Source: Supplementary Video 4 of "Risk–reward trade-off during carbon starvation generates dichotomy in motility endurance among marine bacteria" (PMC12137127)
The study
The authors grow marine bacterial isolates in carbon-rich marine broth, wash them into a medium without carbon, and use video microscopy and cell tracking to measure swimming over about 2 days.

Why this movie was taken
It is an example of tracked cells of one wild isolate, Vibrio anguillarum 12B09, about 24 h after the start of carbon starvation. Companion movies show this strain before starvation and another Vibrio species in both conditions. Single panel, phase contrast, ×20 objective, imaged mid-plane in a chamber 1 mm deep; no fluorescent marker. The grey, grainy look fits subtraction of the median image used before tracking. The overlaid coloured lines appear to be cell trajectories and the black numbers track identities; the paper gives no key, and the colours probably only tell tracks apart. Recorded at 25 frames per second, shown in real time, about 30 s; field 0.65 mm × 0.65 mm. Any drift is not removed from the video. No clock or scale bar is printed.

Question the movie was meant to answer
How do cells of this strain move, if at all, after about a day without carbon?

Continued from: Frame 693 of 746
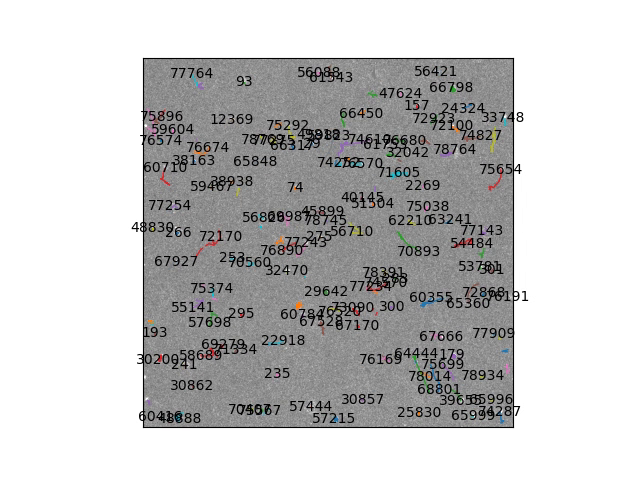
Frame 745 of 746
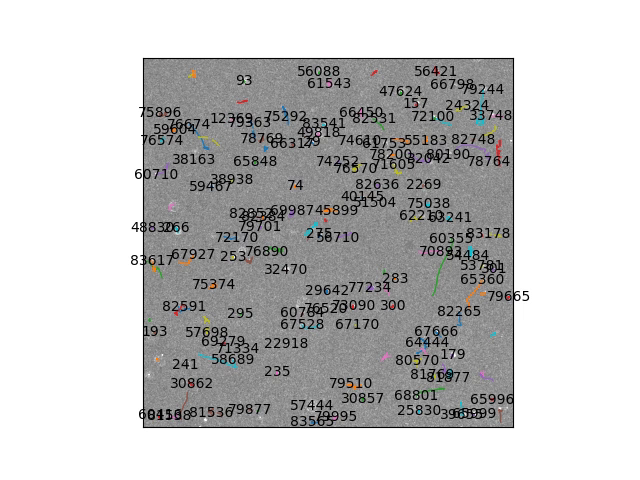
The starved population ends the movie as it began, with part of it swimming vigorously. Cell 60355, which had rested, moved and reversed, now runs about 110 µm in 2 s on a gently curved path, near 50 µm/s overall and easing off at the end. Barring a track swap, its rest was no sign of exhaustion, and its motor can sustain a long run on internal energy. Cell 75654 covers another 50 µm in a second before its label is lost.

Cell 75292 travels roughly 35 µm, then backs up 15–20 µm, a probable motor reversal. Cell 70893 stays put for about a second after its return, then shifts some 35 µm, though 60355 passes close by and tracks could be exchanged. Cells 72170 and 56710 manage only about 12–15 µm/s.

Objects 74, 275 and 300 never swam in nearly 30 s, drifting together by about 40–50 µm. After a day without carbon, then, many cells still swim, pause and reverse, beside non-movers that may be resting, dead or debris; rests of up to 10 s seen here mean that some of them could still start. The share of tracked objects moving faster than 10 µm/s stays near one fifth to one quarter throughout, but thirty seconds cannot show whether motility is declining over hours.

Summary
After about a day without carbon, this *Vibrio* population contains active swimmers beside objects that only drift. Vibrio polar flagella are generally driven by inward sodium flow. The swimmers therefore probably still maintain that gradient, presumably using reserves or recycled material.

By 3.8 s, cells had drawn paths of 30–80 µm in many directions. Fast runs recurred: cell 197 at about 50 µm/s (7–9 s), 29110 above 60 µm/s (12–13 s), 245 at about 50 µm/s (18–21 s) and 60355 near 50 µm/s (28–30 s). Swimmers also doubled back, as cell 75 did by 12.3 s and cell 245 around 21–22 s, probably through motor reversal.

Several cells rested for seconds and then swam: 197 after about 7 s, 22559 after about 7 s, 245 after about 10 s. Each left its resting place empty, which argues against a tracker swap. Objects 74, 275 and 300 showed no swimming; they moved together by about 40–50 µm over 30 s, a shared drift of roughly 1.5 µm/s. The moving share showed no decline within the movie.

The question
Cells of this strain clearly still swim after about a day, in runs of tens of micrometres, often at 25–60 µm/s, with bends, probable reversals and rests. Frames 95, 233, 333 and 745 show running; 307 and 543 show doubling back; 177–233, 387–417 and 441–523 show long rests followed by runs.

Compared with the companion movies, motility is reduced but not lost. About 23% of one-second track segments exceed 10 µm/s here, against about 61% in the same strain with carbon (8 s sampled); their median speed is about 18 against 29 µm/s. At any moment about 13 trails longer than 20 µm are visible here, about 73 with carbon and almost none in *V. splendidus* FF-500 starved for 23 h.

These are shares of track segments, not a motile fraction of cells: track numbers exceed 83,000, so identities turn over heavily, swimmers leave focus, and the movies may differ in cell density. One movie per condition gives no replication.

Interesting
1. Long reversible rests. Cells 197, 22559 and 245 were still for 7–10 s, then swam at about 30–50 µm/s. Intermittent propulsion could stretch limited energy, or simply reflect motor control. Confidence is fairly high that the rests are real, low for their purpose. Measuring rest lengths in fed and starved cells, with labelled flagella, would test this.

2. Still does not mean spent. Cell 245 swam, rested for about 10 s, then swam again, so some apparent non-swimmers may be resting swimmers, and a short recording would undercount motile cells. Confidence is moderate, because most non-movers never started. Tracking single cells for minutes with viability and membrane-potential dyes, then adding carbon, would separate resting from dead cells.

3. Continued turning. Reversals and sharp bends persist, suggesting that starved cells still switch their motors and could search for food. In *V. cholerae*, flicking depends on the sodium motive force (PMC8478464), so the share of flicks among turns could report the energy state of starved cells. Confidence is fairly high for turning, low for chemotaxis. Three-dimensional tracking, nutrient gradients and chemotaxis mutants would test it.

